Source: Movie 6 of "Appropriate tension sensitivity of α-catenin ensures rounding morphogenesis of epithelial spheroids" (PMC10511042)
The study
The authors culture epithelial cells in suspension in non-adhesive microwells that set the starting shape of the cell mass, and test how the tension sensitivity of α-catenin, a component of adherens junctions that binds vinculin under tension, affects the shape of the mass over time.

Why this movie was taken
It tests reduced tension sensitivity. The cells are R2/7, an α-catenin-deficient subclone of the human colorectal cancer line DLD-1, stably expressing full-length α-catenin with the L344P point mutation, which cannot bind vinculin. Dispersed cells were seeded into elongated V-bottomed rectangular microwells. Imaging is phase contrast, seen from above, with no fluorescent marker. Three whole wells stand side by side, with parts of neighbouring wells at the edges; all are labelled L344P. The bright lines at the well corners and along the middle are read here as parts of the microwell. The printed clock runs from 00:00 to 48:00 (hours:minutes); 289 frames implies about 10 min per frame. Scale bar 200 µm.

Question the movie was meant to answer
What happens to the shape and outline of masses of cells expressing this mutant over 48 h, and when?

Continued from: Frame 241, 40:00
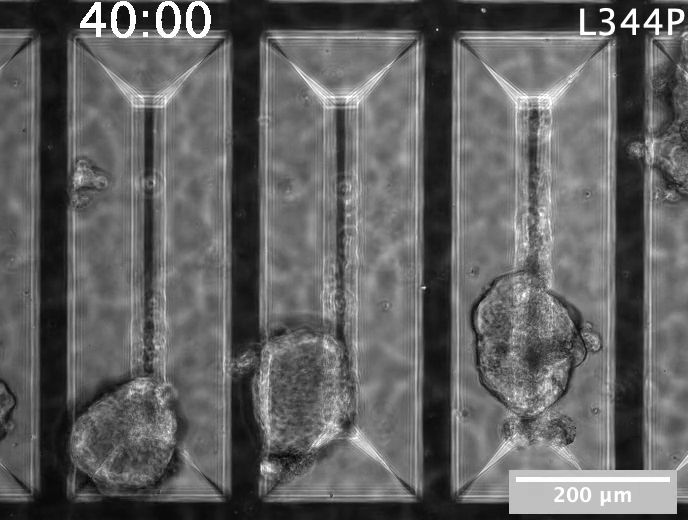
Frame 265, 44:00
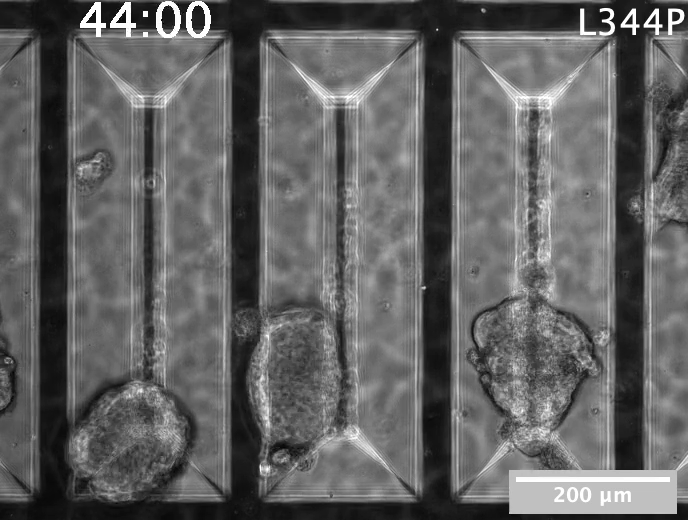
The L344P masses now diverge: one keeps rounding while the others show that rounding is neither complete nor steady. The left-hand mass becomes nearly circular in this view, about 155-160 µm across, with a smoother rim and no clear loss of area, so surface tension probably evens out its shape rather than shrinking it.

The middle mass narrows and lengthens, mostly after 42:40, from about 165 by 130 to 180 by 120 µm as it leaves the groove and settles along the ridge edge. Grip there and tilting probably contribute. The end-wall clump reappears with its own outline, so it was hidden more than absorbed, and the ridge cells round into a compact ball.

The right-hand mass slides about 30 µm toward the end wall, leaving a clump in the groove behind it. It broadens at the shoulders as small buds appear there, while its tapered front meets the older clumps, which extend into a corner groove. Edge cells thus remain loosely integrated. The isolated cluster keeps changing shape, so some cells probably remain alive.

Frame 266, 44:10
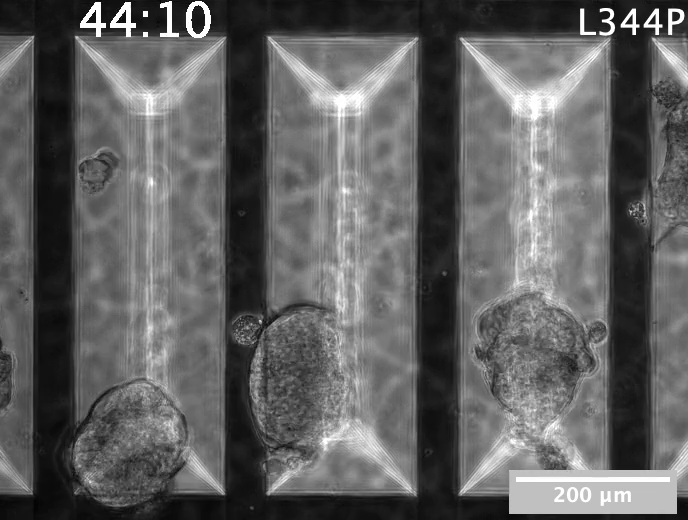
The L344P masses do not visibly reorganise in these 10 minutes. Nearly everything that differs follows a shift of focus toward the ridges and upper parts of the masses, seen as the grooves and corner lines changing appearance together in every well. With upper parts now sharp, the left-hand mass measures about 150 by 170 µm, its far side overhanging the end wall, and the middle one about 185 by 125 µm, its near side overhanging the ridge. These larger outlines are newly visible overhang, so neither contraction nor relaxation can be claimed, and the left-hand mass is less circular than it looked at the lower plane.

The middle mass has smoothly curved ends and a continuous rim, so its squared look probably applies mainly to its lower part, which touches the well. The right-hand mass keeps distinct rounded buds at its shoulders, supporting incomplete integration of edge cells. The clump behind it in the groove blurs from view, which does not mean it was absorbed. The ball on the ridge beside the middle mass is coarsely granular, perhaps because its cells are dying, although phase contrast cannot confirm this.

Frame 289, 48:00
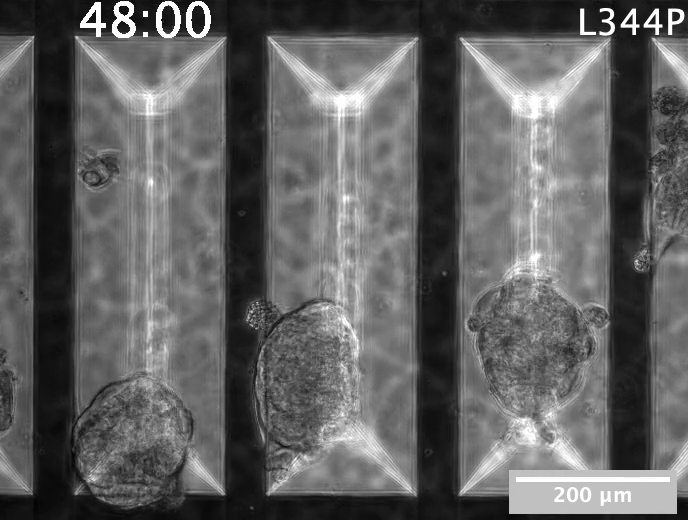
The L344P cells end the movie cohesive but incompletely rounded. In the right-hand mass, the strand in the corner groove shortens and is gone from there by about 46:00, and the body slides roughly 20 µm away from the end wall. Its pointed front then blunts by 48:00, leaving an ovoid near 190 by 140 µm with a small knob at the tip. Cortical contraction probably draws the strand in, although the body could also be hiding it. The shoulder buds persist, so edge cells remain poorly integrated.

The left-hand mass turns angular around 44:50, then smooths again to about 155 by 170 µm. The middle mass shifts back toward the groove without shortening, at about 190 by 130 µm, and the granular ridge ball follows, suggesting attachment.

Across 48 hours, strips of about 470 µm became 170-190 µm bodies, mostly within 20 hours. Compaction and slower smoothing therefore do not need vinculin binding to α-catenin. In companion movies of the same wells, full-length α-catenin and parental masses end about 130-170 µm along the well and round or ovoid, whereas cells with no α-catenin never condense. L344P thus restores most of what α-catenin does, more slowly and perhaps less completely.

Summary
Without a substrate to grip, these R2/7 cells are probably shaped by cadherin adhesion and cortical tension, with the well adding friction and gravity. L344P α-catenin links cadherin to actin but cannot bind vinculin. At 00:00 loose, rounded cells fill the groove as strips about 470 µm long. Local clumps form by 05:00. From 05:20 the left-hand mass folds, and the middle and right-hand masses draw in stepwise, reaching about 300 and 255 µm by 09:20. Lobes then merge while the masses bend and swing, leaving compact bodies about 155-180 µm along their long axes by 21:00. Afterwards the masses mostly slide, probably rotate, and smooth their surfaces, with buds and small clumps beside them. At 48:00 the left-hand mass is rounded, the middle one elongated, and the right-hand one ovoid with shoulder buds. Phase contrast shows neither tension nor junctions. A companion movie made under myosin II inhibition shows wild-type masses still shortening to about 115-150 µm by 21:00, so myosin contraction should not be assumed to drive the shortening here; L344P was not tested in that movie.

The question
The movie answers the descriptive question clearly for three masses. L344P masses stay near full length for about five hours, shorten strongly and unevenly between about 05:00 and 21:00, then change length little while their outlines smooth. The frames at 00:00, 09:20 and 21:00 show the shortening; 32:10 and 48:00 show the later smoothing and incomplete rounding. Exact timing is less certain because folding, tilting and overhang onto ridges alter the projected length. On tension sensitivity, companion movies of the same wells supply the missing comparison. Cells without α-catenin never condense. Parental and full-length α-catenin masses start shortening at about 03:00-04:20, span roughly 250-355 µm at 05:00 and 135-230 µm at 09:20, when L344P masses still measure about 255-330 µm. So vinculin binding to α-catenin is not required for compaction but probably speeds it. Three wells per line in separate recordings, with unknown cell numbers, leave the size of that effect and any difference in final roundness uncertain.

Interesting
First, the masses fold, pause and release instead of shortening evenly (05:20-16:00). Uneven forces against friction could explain this. Parental and full-length masses also bend and swing out of the groove, so the behaviour is not specific to L344P. I am confident of the motion, less of the cause. Side-view imaging with myosin reporters, blebbistatin on L344P and varied well coatings would test it.

Second, buds and small clumps keep their own outlines beside the masses for hours, as at 32:10 and 48:00, and at 39:20-39:50 one mass is drawn out toward its clumps before rounding again. Weaker adhesion, stronger local contraction or cell death could keep them apart. Buds also stand beside parental and full-length masses, so they cannot be put down to the mutation without counting. Mosaic nuclear labels, E-cadherin imaging and a death dye would separate these causes.

Third, the masses look larger at 48:00 than at 21:00; the left- and right-hand outlines grow by roughly 15-20% in area. Full-length masses in the companion movie also become larger and denser, which favours proliferation, but flattening, tilt and the late focus shift could contribute. My confidence is low. Three-dimensional volumes, nuclear counts and a proliferation block would decide.

